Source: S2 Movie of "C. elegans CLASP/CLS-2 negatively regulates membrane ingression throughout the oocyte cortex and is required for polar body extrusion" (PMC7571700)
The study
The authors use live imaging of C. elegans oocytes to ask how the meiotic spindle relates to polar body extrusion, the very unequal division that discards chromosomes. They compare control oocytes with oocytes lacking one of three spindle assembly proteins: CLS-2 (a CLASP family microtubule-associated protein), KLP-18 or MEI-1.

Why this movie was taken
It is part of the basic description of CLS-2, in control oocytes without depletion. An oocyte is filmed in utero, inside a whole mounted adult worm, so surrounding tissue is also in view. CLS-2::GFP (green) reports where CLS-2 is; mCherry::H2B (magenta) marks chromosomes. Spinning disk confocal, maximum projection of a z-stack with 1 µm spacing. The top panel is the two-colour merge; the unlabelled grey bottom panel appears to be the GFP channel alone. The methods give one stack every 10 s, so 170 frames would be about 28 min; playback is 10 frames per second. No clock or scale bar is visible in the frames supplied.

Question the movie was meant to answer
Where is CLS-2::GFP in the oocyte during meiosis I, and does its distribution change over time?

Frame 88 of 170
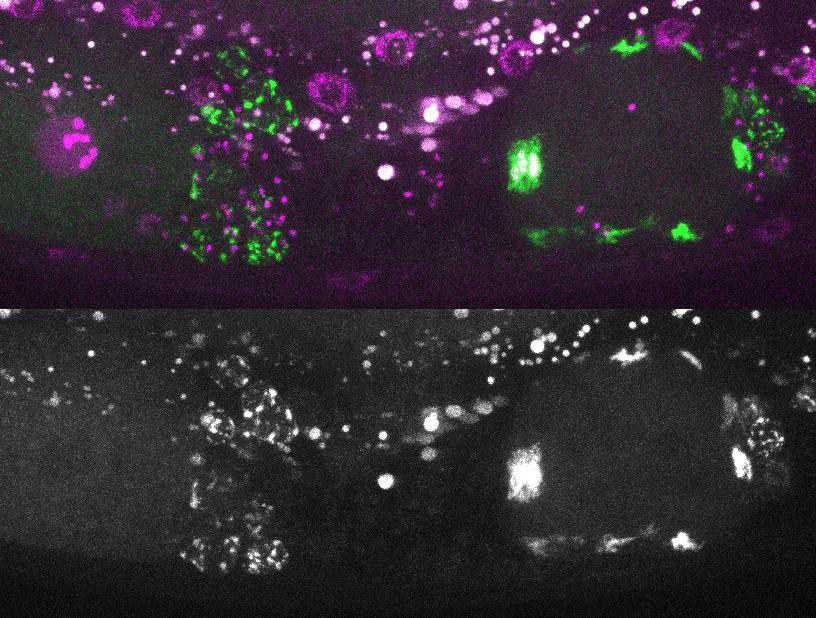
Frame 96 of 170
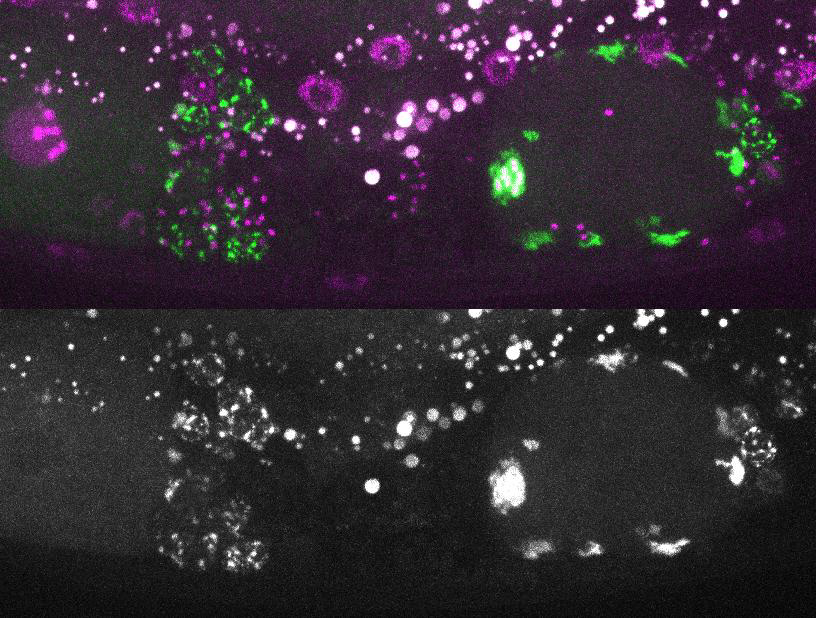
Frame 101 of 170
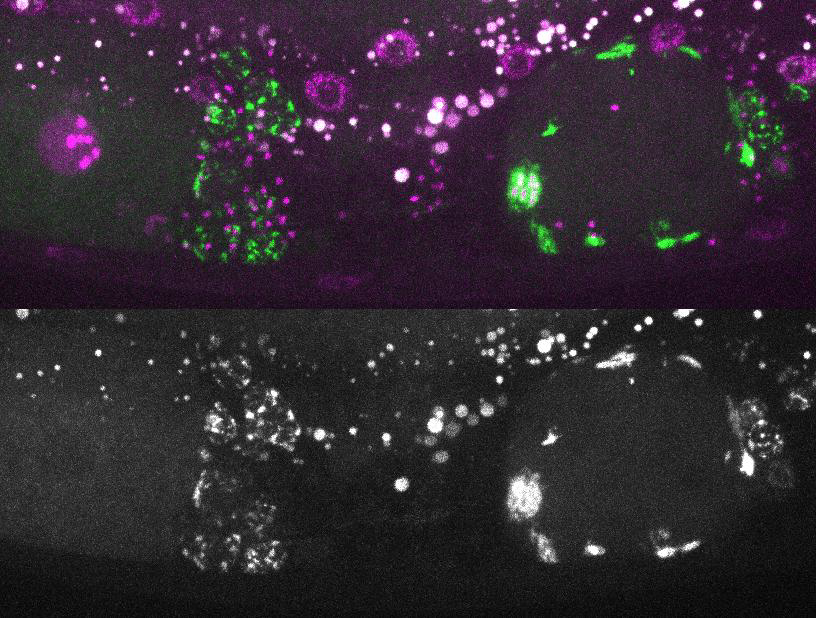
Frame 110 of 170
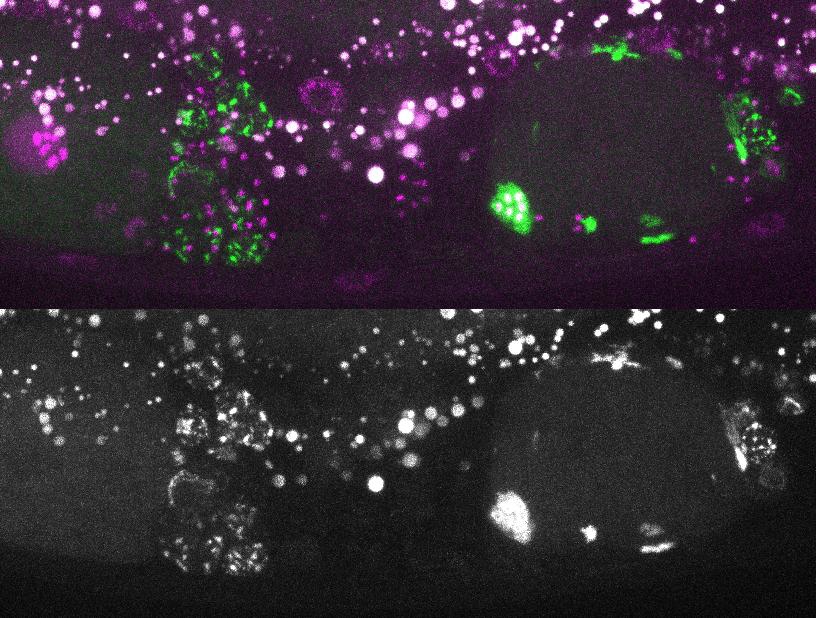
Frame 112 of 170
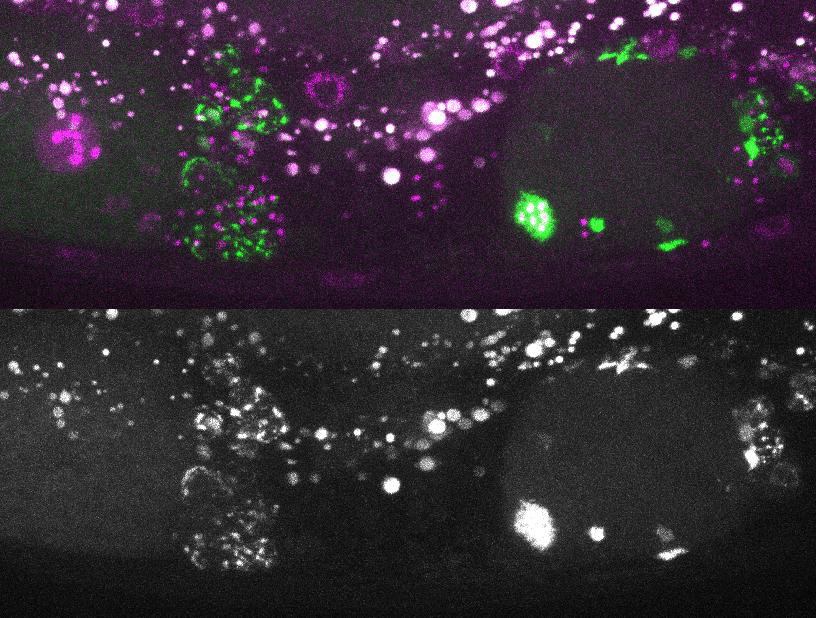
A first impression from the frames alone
The spindle slides along the cortex to a CLS-2 patch, joins it, and stays there. Seen: the patch turns from lying flat to an oblique streak pointing at the spindle (97-102), becomes a tail on the spindle (102-107), then has no separate existence (110-116). Meanwhile the spindle moves along the rear cortex to the corner of the cell and remains near there through anaphase. Inference: microtubules or a shared cortical flow could pull spindle and patch together, making the patch a CLS-2 store or a temporary anchor. Spindle uptake of a cortical patch is not explained by the background. Depth overlap remains possible.

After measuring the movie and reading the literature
Egg spindle merges with nearby protein patches
In the two worm eggs filmed for the protein CLS-2, three of four patches of it that came very close to the chromosome-sorting spindle touched it and vanished into its outline a few minutes before the chromosomes separated; whether their protein really enters the spindle is untested.

Three tests this claim needs cannot be run: contact in depth (both CLS-2 movies are projections), transfer of protein (no photoconversion, GFP saturated), and the force (microtubules unlabelled). What follows is merging as seen in projection: 3 of 4 close patches, in two oocytes.

In the C. elegans oocyte CLS-2 sits on the meiotic spindle and in scattered sub-cortical patches, the linear elements made of outer kinetochore proteins. The first reader saw the spindle slide to one patch, join it and stay. The pixels bear this out. Measured against a sperm DNA dot, the patch keeps its place but swings from lying along the cortex to pointing at the spindle (frames 97-101). It forms a bridge at 102, its outer tip remains at the cortex until 105, then it is drawn in, leaving one compact body by 110-112. The chromosomes move about 6 µm and turn end-on meanwhile. Two other patches last until 128-130.

The paper's only other CLS-2 movie repeats the merger but not the slide. Two patches on opposite sides of the spindle join it at frames 4-7; the gaps close from 9-10 px within two frames while the spindle does not grow overall, and the chromosomes move only about 1 µm. Remote patches last many frames longer. So the spindle moved to a patch in 1 of 2 oocytes, and the anchor reading is not supported.

Several measurements count against a simple uptake story. A second patch in the main movie sat within about 2 µm of the spindle or touched it through much of frames 70-96, then parted and faded. In the other movie the upper patch dimmed 18% just before joining, and near-spindle GFP fell steadily with no rise. In the main movie combined GFP did not fall at joining (237-254k, then 259-277k), but the unmerged spindle itself varied from 208k to 295k. Local dissolution or overlap therefore remains possible.

The link is inferred: linear elements bind microtubules and become nearly immobile without tubulin (PMC13245919), mostly shown at an earlier stage.

The source text says only that patches disappear around anaphase. Its two relevant figures, Fig 2 and S1 Fig, skip the merger. The nearest paper opened, PMC10569601 from the same lab, reports linear elements fusing and fragmenting near the spindle and elsewhere. What remains new is merger with the spindle itself, a modest extension that their unseen movie may already contain. A z-resolved, unsaturated recording with one photoconverted patch would settle it.

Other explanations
1. Overlap at different depths, about 20%. For: maximum projections; one S2 patch touched in projection and separated. Against: bridge, axis pointing at the spindle, tip retraction, no re-emergence in 3 of 3 merging patches.
2. Local dissolution beside the spindle, protein perhaps rebinding there, about 25% (can coexist with contact). For: patches fade before anaphase; S1 upper patch dims 18% before joining; S1 remote signal falls 117k to 93k over frames 3-8. Against: S2 patch stays bright as a tail, combined GFP does not fall at joining, and distant patches last minutes longer.
3. Shared flow carrying both, about 10%. Against: S2 patch turns about a fixed centre while the spindle moves; S1 patches merge from opposite sides.
4. Patch as anchor or attractor, about 10%. For: S2 spindle moves about 6 µm to the patch and stays (1 of 2 oocytes). Against: S1 (0 of 1); the stay outlasts the patch; spindle rotation before anaphase is ordinary (established knowledge).
5. Worm or camera movement: not the cause, as measurements are relative to a dot, though 5-10 px jitter remains.

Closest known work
PMC10569601 (opened; same lab, 2023) is nearest: linear elements containing CLS-2, BUB-1 and KNL-1 'were mobile, sometimes fusing together or fragmenting into pieces both near the spindle and throughout the oocyte'. Same: structures, stage, mobility, fusion near the spindle. Left as new: a sub-cortical patch turning, bridging to and merging with the metaphase spindle itself, with its timing. Its S1 Movie may show this but could not be opened.
PMC13245919 (opened; 2026): linear elements bind microtubules and ER, merge during assembly, need microtubules for motility, stay relatively stationary in streaming, disassemble in anaphase I. Joining the spindle not found in passages read.
PMC10005782, PMC5684144, PMC10329006 (opened, word search only): oocyte kinetochore and CLS-2 work; no patch-spindle merger in returned passages.
PMC7571700: the source. Papers outside the open collection were not seen.

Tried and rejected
- Transfer by GFP conservation: inconclusive in S2 (saturation, 208-295k swings unmerged) and in S1 (patch only about 8% of spindle signal, steady decline, no rise).
- Spindle swelling closes the gap: not supported in S1.
- Drift or worm movement as cause: rejected.
- Global patch loss as cause: rejected in both movies.
- Every close patch is captured: rejected by the second S2 patch.
- Patch attracts the spindle as a rule: 1 of 2 oocytes, not kept.
- Repeated or spliced frames at 80-130: none seen.

